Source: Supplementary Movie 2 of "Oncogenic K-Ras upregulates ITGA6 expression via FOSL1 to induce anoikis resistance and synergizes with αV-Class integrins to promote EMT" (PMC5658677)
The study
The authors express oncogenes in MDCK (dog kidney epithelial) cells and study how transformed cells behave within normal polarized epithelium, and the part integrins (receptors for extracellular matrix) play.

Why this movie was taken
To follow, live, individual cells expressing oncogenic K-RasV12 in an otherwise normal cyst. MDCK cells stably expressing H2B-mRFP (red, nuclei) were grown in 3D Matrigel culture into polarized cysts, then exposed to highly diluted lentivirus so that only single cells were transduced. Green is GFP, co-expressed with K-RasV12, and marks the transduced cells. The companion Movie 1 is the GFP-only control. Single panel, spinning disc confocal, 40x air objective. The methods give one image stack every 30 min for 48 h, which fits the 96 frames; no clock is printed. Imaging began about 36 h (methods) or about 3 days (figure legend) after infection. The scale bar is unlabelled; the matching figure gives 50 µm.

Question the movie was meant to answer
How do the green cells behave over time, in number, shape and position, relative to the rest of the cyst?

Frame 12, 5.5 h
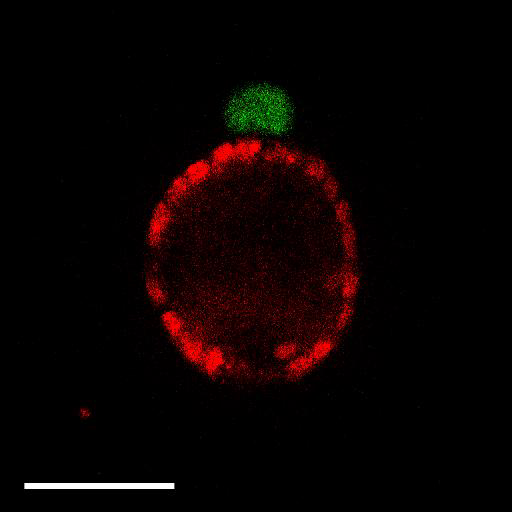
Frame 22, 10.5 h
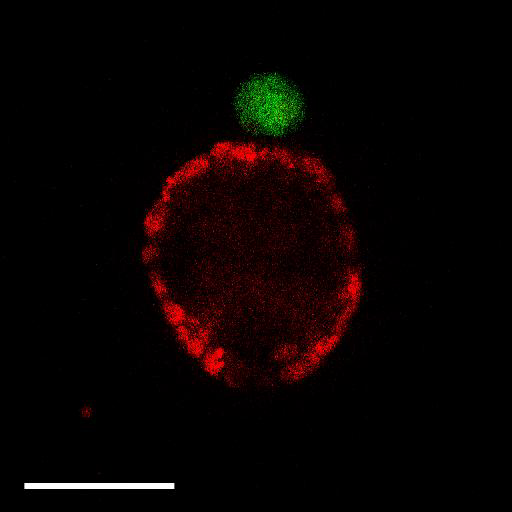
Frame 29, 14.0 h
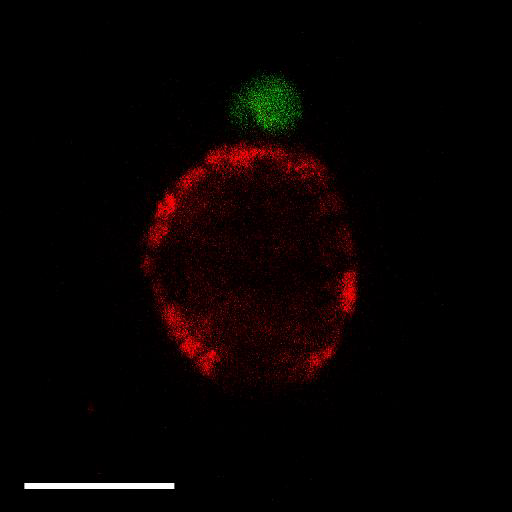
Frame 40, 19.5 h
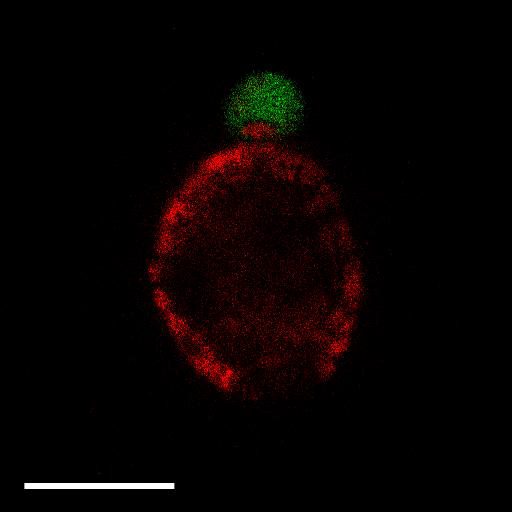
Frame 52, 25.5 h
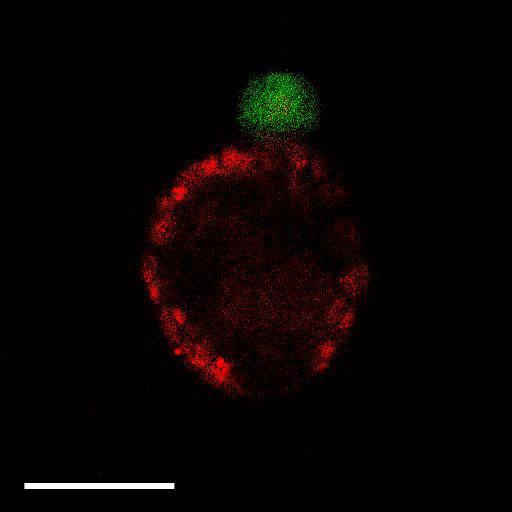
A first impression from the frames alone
The extruded K-RasV12 cell appears to divide outside the epithelium about 10 h after leaving it. Seen: at 16 h the GFP body is two-lobed and holds a compact H2B-mRFP bar about 10 by 3 µm. At 16.5 h two compact masses about 12 µm apart, on a line at right angles to the bar, replace it. Known: detached epithelial cells often arrest or die by anoikis, and oncogenic Ras can override this. Inference: basal extrusion did not remove the cell from the cycle, so an exit that clears a mutant cell from the tissue may instead place a proliferating cell against the matrix. Cytokinesis is not resolved, and a dividing neighbour overlapping in depth is possible.

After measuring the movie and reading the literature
Cell division inside an extruded K-Ras clump
In one cyst, about 12 hours after a green K-Ras-mutant clump left the wall, one cell in the clump probably divided, though the clump probably already held more than one cell and the paper already says and draws that these outgrowths proliferate.

The tests that would settle this cannot be run here: there are no z-stacks, cytokinesis is not seen, and no mitosis in the control could be found for calibration. Equal sharing of red and GFP between the two masses was tested and failed. What follows rests on one event in one clump.

A green K-RasV12 body leaves the wall of a normal MDCK cyst on the matrix side at 3.5-5 h. At 16.0 h a histone-red bar, 8.7 by 2.4 µm, lies within GFP. At 16.5 h two compact masses lie 11.5 µm apart on an axis at right angles to it, with closely matched areas at 60% of peak. The signal is far above anything in the body over frames 9-32 and above a permutation null. Compact red objects occur in 14 of 88 frames, but a bright, elongated bar followed by a matched pair occurs once.

The simplest reading is metaphase then anaphase or telophase of a clone cell, about 62%. Against it, the masses are tilted 73 degrees to each other, the lower has more red, and the lower sits in much weaker GFP (32 against 115). A red, GFP-poor cap appears at the base one frame before the bar, and red remains there afterwards. So the lower mass may belong to a cyst cell, and the upper may be the same plate, rotated. Counting those readings, I put a clone cell in mitosis at about 73% and any mitosis in or touching the clump at about 85%. The bar is dimmer than a condensed rim nucleus should be, which favours a clone cell (inference).

The first reader's framing goes too far. The body was probably not a single cell: two red patches pass threshold in 2 of 24 frames before the bar, and another lies beside it. It sits on the matrix side, so detachment and escape from anoikis are untested, as is any role of Ras or integrins; the control has no extruded cell.

The paper states that K-RasV12 cells proliferate rapidly, form outgrowths and are extruded. It shows a basal outgrowth with several nuclei, and its Supplementary Figure 1 appears to draw a mitotic figure in one. Its stills of this cyst skip 16 h. PMC8664939 shows basally extruded KRasV12 cells dividing twice in 15 h in zebrafish. This is therefore a probable, unmarked instance of something already known. The unequal surroundings of the two masses are the only unusual feature, and focus or overlap could explain them.

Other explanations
1. GFP-negative or rim cell dividing while overlapping the clump in depth: about 12%. For: a red, GFP-poor cap appears between rim and clump at frame 32 (red 83, GFP 8) and a red spot is there in frames 35-45 (red 57-124, GFP 12-39); lower mass in weak GFP. Against: GFP 66-115 around the bar and upper mass; bar too dim for a condensed rim nucleus (inference). 
2. A clone plate still in metaphase, rotated 42 degrees and moved about 5 µm, with the lower mass an unrelated cap nucleus: about 11%. For: the upper mass has as much red as the bar (11,125 against 10,048); the cap was already present; unrelated compact objects do occur (14 of 88 frames). Against: two matched compact masses in one frame and the perpendicular axis. 
3. Pyknotic fragments or unrelated debris: about 10%. For: compact red specks elsewhere in the body, frames 48 and 59-83. Against: none in frames 9-32; those bright enough to compare are smaller or rounder; the clump later grows. 
4. Other overlap or undetermined: about 4%. 
5. Noise, bleed-through or compression: under 1%.

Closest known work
Nearest: PMC8664939 (Fadul 2021, passages read). KRasV12 zebrafish epidermal cells extrude basally and then divide; histone-mCherry movie with two divisions within 15 h after invasion. Same: basal exit followed by division. Differs: in vivo, p53 morphants, invading cells; here an MDCK cyst and a probably multicellular clump. Left as new: only an unmarked probable instance in MDCK, n = 1. 
PMC9618776 (passages read): restates that basally extruded KRas cells invade and divide. 
PMC7210301 (passages read): RasV12 in Drosophila accessory gland gives many-celled green masses outside the gland; no timed mitosis in the passages read. 
PMC7063569, PMC7614879 (abstract openings only): RasV12 alters mitotic rounding and division orientation; not extruded cells. 
PMC6224566 (abstract opening only): Src cells use cytokinetic-ring components to extrude; a different event. 
PMC5658677: the source. 
Leung and Brugge, 'Outgrowth of single oncogene-expressing cells', was a lead from memory; the search did not return it.

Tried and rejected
Repeated frames, saturation and bleed-through as the source of the bar: rejected. Equal sharing of red between the masses: failed, though a single section of unknown focus makes it a weak test. Following daughters after frame 34: not possible. Other mitoses in the clump: compact objects in 14 of 88 frames but no second bar-then-pair sequence. Calibrating on a control mitosis: none found. Cell number from clump area (about 2,200 px at frame 1, mostly 3,000-4,000 before the event, about 6,700-7,700 at frames 73-86): growth, but focus, a lumen or swelling prevent conversion to a count.

